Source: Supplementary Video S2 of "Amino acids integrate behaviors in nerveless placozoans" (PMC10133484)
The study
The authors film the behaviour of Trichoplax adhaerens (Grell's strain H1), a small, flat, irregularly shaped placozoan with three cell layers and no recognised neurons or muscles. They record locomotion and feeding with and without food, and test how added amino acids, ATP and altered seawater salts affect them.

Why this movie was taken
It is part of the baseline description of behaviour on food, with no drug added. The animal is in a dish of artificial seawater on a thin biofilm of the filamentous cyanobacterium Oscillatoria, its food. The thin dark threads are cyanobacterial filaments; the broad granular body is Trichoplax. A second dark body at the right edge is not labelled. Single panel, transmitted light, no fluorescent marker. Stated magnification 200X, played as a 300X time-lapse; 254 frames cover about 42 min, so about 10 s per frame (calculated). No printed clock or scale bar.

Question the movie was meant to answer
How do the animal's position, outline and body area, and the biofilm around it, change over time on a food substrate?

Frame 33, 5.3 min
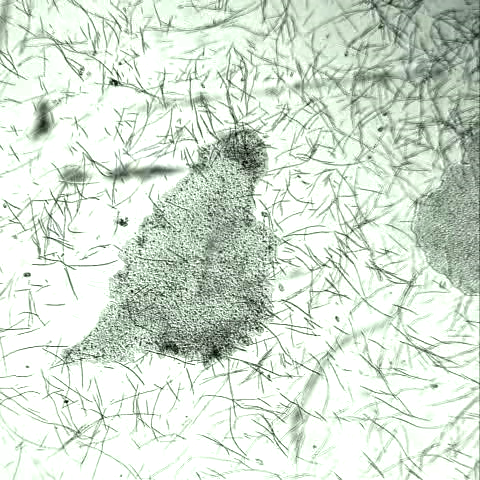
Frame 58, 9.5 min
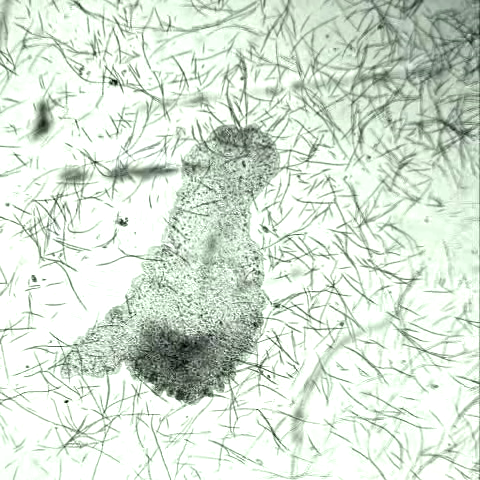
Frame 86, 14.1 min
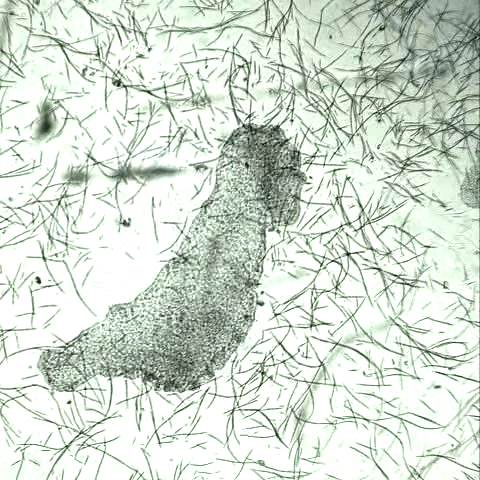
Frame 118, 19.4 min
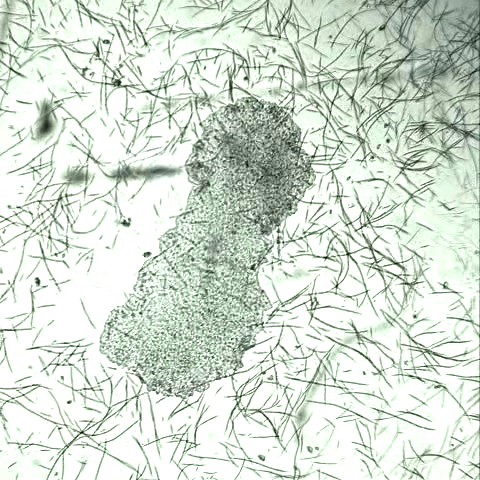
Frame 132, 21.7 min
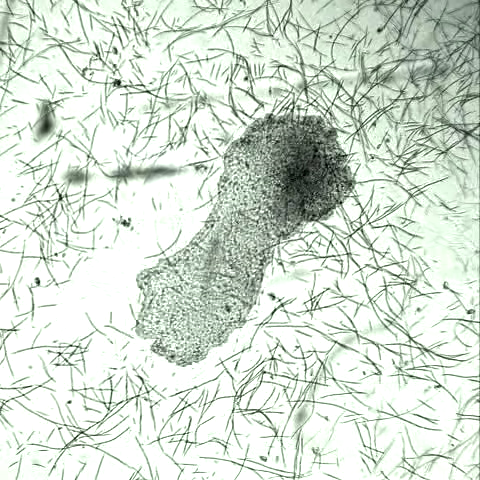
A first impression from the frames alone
Near-regular contraction rhythm that appears to lengthen and deepen with time. The notes place area minima near 1.3, 8.0, 15.2, 22.3, 29.9 and 38 min. The intervals are about 6.7, 7.2, 7.1, 7.6 and 8.1 min. The spacing is narrow for an animal whose feeding ground, outline and direction of travel all change, and it drifts slightly longer. Relative shrinkage is also greater in later cycles (about 10% at 8.0 min; a rebound of more than 40% after 29.9 min). Inference: a slow body-wide oscillator may set pauses, with feeding state changing its period and gain. Food exhaustion alone would probably give more variable intervals. One animal and five intervals cannot establish the drift, and temperature or light could produce it.

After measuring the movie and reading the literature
A feeding placozoan contracts every seven minutes
One nerveless animal grazing on a bacterial film shrank and spread six times, about every 7 minutes, with little variation; individually steady pause cycles were already published, and whether the rhythm really slows or deepens remains unproven.

Two tests come first because they fail or are missing. The proposed slowing and deepening does not repeat across feeding animals, and nothing here separates an internal timer from digestion time. Those would need food removal, fixed temperature and many isolated animals.

Trichoplax feeds by stopping, spreading, digesting food beneath it, churning, then letting go and shrinking before a short move. In this one animal the cycle is regular: 6 of 6 area minima give intervals of 6.83, 7.17, 7.17, 7.50 and 8.17 min (CV 6.9%). Motion inside the body repeats at 7.33 min (autocorrelation 0.66) and filament motion outside has no such peak, which argues against lamp or camera cycling. Optical density shows only three of the six contractions as prominent peaks. Figure 1C is one cycle of this movie, rotated; its one-minute panels match frames 174 to 228 in steps of six, supporting 10 s per frame.

Lengthening is unresolved. Area intervals (rho 0.90, p 0.042), speed troughs and optical density rise. Fastest contraction, motion peaks, motion troughs and speed peaks are not monotonic, and most of the rise is the last interval. Depth goes from 5.6 to 35% and back to 19.5%. I infer, without testing, that loss of attachment explains the large contractions. The two lobes darken at different times, so the body does not contract uniformly.

Videos 9 and 10 show repeated contractions on food, with a pooled median of 23 frames (7.7 min at an assumed 20 s per frame; 11.5 min at 30 s). Only 5 of 18 tracks are regular and 13 are not, some perhaps through missed minima. Interval trends are positive in 6 of 18, negative in 10; among the five regular tracks three are positive, one strongly. Depth trends are positive in 7 of 18. Off food, Video 7 before glutamate has no area peak near 7 min and Video 3 only a weak one.

The source paper describes the cycle as 10-20 min, plots one animal at about 20 min, and suggests pattern-generator activity. Senatore and colleagues, the nearest paper I opened, already reported pause periods more uniform within than between animals in peptide, and about 9 min for groups feeding on algae. What remains new is a six-contraction area and motion record in one grazing animal.

Conclusion: a measured example of known behaviour. Its cause and any change of period or gain with feeding are untested.

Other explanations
Rivals 1 and 2 are alternative pacing mechanisms within the best explanation; 3 and 6 could add to either.
1. Endogenous oscillator sets the pauses (0.4). For: low CV; 6-8 min locomotor rhythm off food in Fig 2A; the authors propose pattern-generator-like activity. Against: no area rhythm in V7 before glutamate, only weak motion peaks (0.16 at 6.0 min); 13 of 18 feeding tracks irregular.
2. Digest-and-move cycle paced by each footprint (0.5). For: quiet attachment after each spread, steps around contractions. Against: timing stays steady while shape and displacement vary. Clearing per cycle was not measured.
3. Feeding state lengthens the period and raises the gain (0.1). For: area, speed-trough and density intervals rise; 3 of 5 regular tracks have positive interval trends, one rho 0.95. Against: four other markers are not monotonic; the last contraction is shallower; only 6 of 18 tracks have positive interval trends (10 negative, 2 zero), and 7 of 18 positive depth trends, 1 of 5 among regular ones.
4. Camera, focus or lamp (<0.02): no rhythm outside the animal.
5. Temperature or light drift behind the lengthening: untestable; 24 C is given for culture.
6. Neighbour signalling (0.1): pauses can spread between animals; the neighbour is mostly off-frame, so untestable.

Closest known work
Nearest: PMC5612019 (Senatore 2017; passages read). Same: repeated pauses; in continuous peptide the period ran 5-17 min (9.11 +/- 4.22) and "was more uniform within individual animals"; groups feeding on algae paused every 9.09 +/- 4.6 min. Differs: pauses scored from kymographs, not body area; uniformity is stated for peptide, not natural grazing. Left as new: a frame-by-frame area and internal-motion record of six contractions in one grazing animal, which is a measurement of a known kind.
PMC10133484 (source; text passages and figures read): same animal and cycle; states 10-20 min and does not measure regularity.
PMC4558020 (Smith 2015; passages read): periodic pauses, more frequent with algae, timelines in Fig 1E; no area period in the passages read.
PMC6737977 (search abstract only, not opened): periodic feeding pauses.
PMC10089153 (search abstract only, not opened): locomotor order against body size.

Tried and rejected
- A white-pixel threshold mask lost pale tissue and flickered; replaced. One classifier run returned no output.
- Top and bottom lobes darken at different times, so contraction is not uniform over the body, against a simple body-wide contraction; no formal lag was fitted.
- V7: a post-glutamate motion rhythm suggested by the first trace was not confirmed by a second, also unstable mask (9.7 min, 0.38). No claim made.
- V9/V10: one script gave no output. Tracks fragment or merge, some may be the same animal twice, and the 5-minima rule favours oscillating animals. The regularity cut-off was chosen after seeing the data. In a looser tracking the steadiest V10 track ran 22, 23, 23, 22, 22, 21, 20, 24, 14 frames, slightly shortening at the end.
- 20 s per frame in V9/V10 is assumed (600X at 30 frames/s); at 30 s the pooled median would be 11.5 min, not 7.7. File rate could not be read.
- Four literature searches showed no paper on period drift during feeding; absence is not proof.

